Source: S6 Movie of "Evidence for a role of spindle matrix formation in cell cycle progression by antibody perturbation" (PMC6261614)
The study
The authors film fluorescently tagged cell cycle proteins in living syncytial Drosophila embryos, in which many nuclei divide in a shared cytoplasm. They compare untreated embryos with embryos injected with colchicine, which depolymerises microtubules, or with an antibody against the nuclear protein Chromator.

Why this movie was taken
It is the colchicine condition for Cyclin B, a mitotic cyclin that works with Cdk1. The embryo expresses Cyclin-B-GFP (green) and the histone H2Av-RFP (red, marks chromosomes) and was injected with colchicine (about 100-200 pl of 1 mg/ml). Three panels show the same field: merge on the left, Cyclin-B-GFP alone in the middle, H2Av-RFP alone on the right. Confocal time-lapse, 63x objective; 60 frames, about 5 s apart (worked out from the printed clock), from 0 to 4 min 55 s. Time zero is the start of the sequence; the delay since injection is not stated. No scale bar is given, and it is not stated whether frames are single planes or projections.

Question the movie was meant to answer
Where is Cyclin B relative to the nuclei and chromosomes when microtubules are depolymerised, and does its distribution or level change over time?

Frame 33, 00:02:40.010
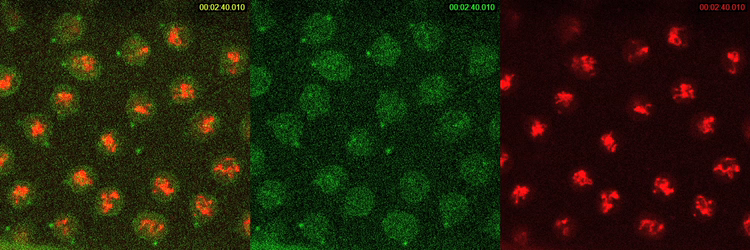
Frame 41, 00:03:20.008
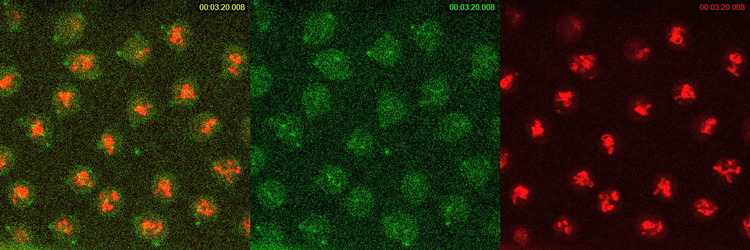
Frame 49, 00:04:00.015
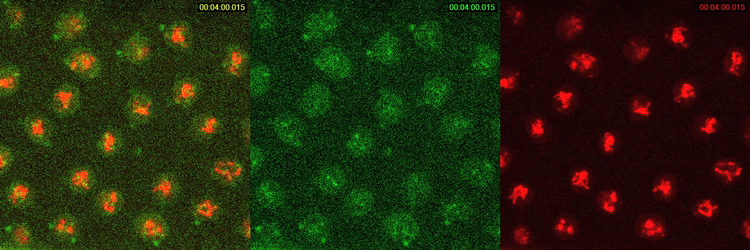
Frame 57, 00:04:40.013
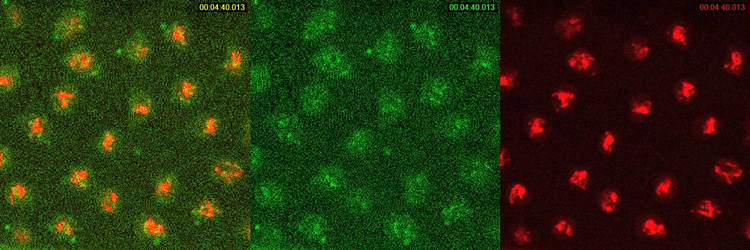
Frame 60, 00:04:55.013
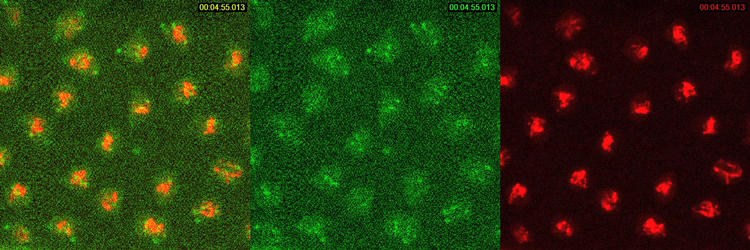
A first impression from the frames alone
Cyclin B stays in a compartment after its rim is gone, and the compartment contracts onto the chromosomes without a spindle. Frames: the rim is gone by about 2:00, yet Cyclin B stays above the cytoplasm in an area wider than the chromatin. From about 2:40 these areas narrow, lose their sharp edges and become brightest at the centre. Known: the fly envelope opens in mitosis, so a freely soluble protein should equilibrate, and a spindle matrix has been reported to contract around chromosomes with colchicine (PMC4114980, cited in the notes). Inference: binding to a deformable matrix, or to chromosomes with a short-range gradient, retains Cyclin B better than a sealed barrier would. Shrinkage of the surrounding membrane is an alternative.

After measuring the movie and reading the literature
Cyclin B's shared nuclear zone shrinks slightly, blurs
In one fly embryo without microtubules, the zone of Cyclin B around the chromosomes narrowed and blurred over about two and a half minutes in all ten nuclei followed, but other markers in sister movies show that the surrounding membrane pocket may shrink by a similar amount, so a matrix pulling Cyclin B onto the chromosomes is not demonstrated.

What cannot be tested here comes first: no movie shows membrane, matrix and Cyclin B together, no z-stacks exist, and each marker comes from one embryo. The cause of the contraction is therefore open.

The observation stands. After the rim fades, the Cyclin B zone narrows and blurs. Half-maximum radius fell in 10 of 10 tracked nuclei (median 0.86) and edge width rose in 10 of 10. Narrowing begins somewhat before frame 29. Focus jumps occur and chromosome signal ends about 10% low, so a small depth effect remains possible.

The reading as contraction onto chromosomes is weaker. Chromosomes compact toward the middle, and Cyclin B over them rises about 28%. With chromatin and a margin removed, zone brightness is unchanged on median, though three nuclei lose 14-23%, and the radius shrinks by a median 10%, with one nucleus almost unchanged. Other residents shrink by similar amounts in sister movies: Ran by 9% with a sharp edge, and the ER-free hole by 12% around and after dextran entry. Ran's images show a dark core rather than convergence. But both baselines wander by comparable amounts before permeabilisation, and the ER hole ends only 4% below its first frame. The match is suggestive. Polo narrows, blurs and ends as bright spots. In the Chromator-antibody arrest, where the paper reports no envelope breakdown, the Cyclin B zone does not narrow; that movie differs in several ways and is not a matched control.

Retention is better supported, in one embryo. In the dextran movie 70 kDa dextran is near equal inside and outside for 90 s while Cyclin B remains enriched. Organelle exclusion raises dextran by only about 8%, so binding or slow exchange is likely; the partner is not shown. Retention is temporary: the broad zone later halves and fades to spots, which the supplementary plot labelled "unchanged" does not convey. Destruction, focus or bleaching could contribute. Edge blurring appears only late in that movie.

My best account, about 55%, is modest shrinkage of the former nuclear space, edge loss of Cyclin B and accumulation at chromosomes. A contracting matrix that draws the membrane with it would look the same and keeps about 25%.

The paper reports the retention and draws a zone of fixed size. Matrix contraction in colchicine is already stated in PMC4114980. What is new is the measured narrowing and blurring of Cyclin B in one embryo, and its contrast with Ran: a new case of a known kind.

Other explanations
Matrix contraction retaining Cyclin B (first reader), about 25%. For: post-permeabilisation retention in S7; contraction of a matrix in colchicine is stated in PMC4114980. Against: Ran, which the source paper also assigns to the matrix, keeps a sharp edge and no central peak in images. A matrix that shrinks and draws the membrane with it is not excluded. Matrix proteins in colchicine were not available in the movies opened.
Edge loss plus kinetochore binding with no real shrinkage, about 12%. For: edge widening, in-plane excess down 9%, S7 zone fading to spots, unstable ER and Ran baselines. Against: Ran and the ER hole shrink steadily late without Ran blurring.
Focus drift or depth effect, about 8%. For: focus jumps, H2Av about 10% down, no z data, baseline wander in sister movies. Against: 10/10 nuclei, a steady trend through the jumps, similar late trends elsewhere.
Organelle exclusion alone: too small for retention (dextran about 1.08). Chromatin compaction alone: explains the bright centre, not the shrinkage left after chromatin removal.
Not tested: Cyclin B destruction, focus or bleaching as causes of the late S7 loss.

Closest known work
Nearest: PMC4114980 (opened in passages): states from earlier work that the spindle matrix contracts and coalesces around chromosomes when microtubules are removed just before metaphase, and that free tubulin is about 1.6-fold enriched in the Chromator-defined nuclear space. Differs: matrix proteins, a matrix already stretched on a spindle, no Cyclin B. 
PMC6261614 (source, opened in passages): same retention of Cyclin B, Polo and Ran in colchicine; shrinkage and edge loss not described. 
Left as new: the measured narrowing and edge blurring of the Cyclin B zone in one embryo, and its contrast with sharp-edged Ran.
PMC6932760 (opened in passages): in colchicine ER gathers at the nuclear rim, then becomes disorganised. PMC4331435 (opened in passages): mitotic ER reorganisation driven by Cyclin A; no colchicine Cyclin B zone in the passages returned. 
Search openings only: PMC3594322, human cyclin B1 binds mitotic chromosomes; PMC11222656, soluble tubulin concentrates in the nuclear volume in C. elegans.

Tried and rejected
Sigmoid-fit radius exaggerated the shrinkage (median ratios 0.71-0.81) because the central peak pulls the fit; replaced by half-maximum and chromatin-removed profiles. Distance-from-chromatin profiles are confounded because the chromatin mask itself shrinks. The first chromatin-removed run crashed in its second half and was fixed. S7 sigmoid radii are approximate (close neighbours, fading zones): 11.5 px at frame 83, 10.6 at 104, 9.6 at 114, with edge width not rising until frame 114, so early blurring as in S6 is not reproduced there. Radial averages did not resolve Ran's dark core (centre 68-80 against zone 70-80); that part rests on the images. S5, untreated Cyclin B, was not opened (five-movie limit). Searches for the organelle-exclusion-envelope idea returned no fly paper on it.

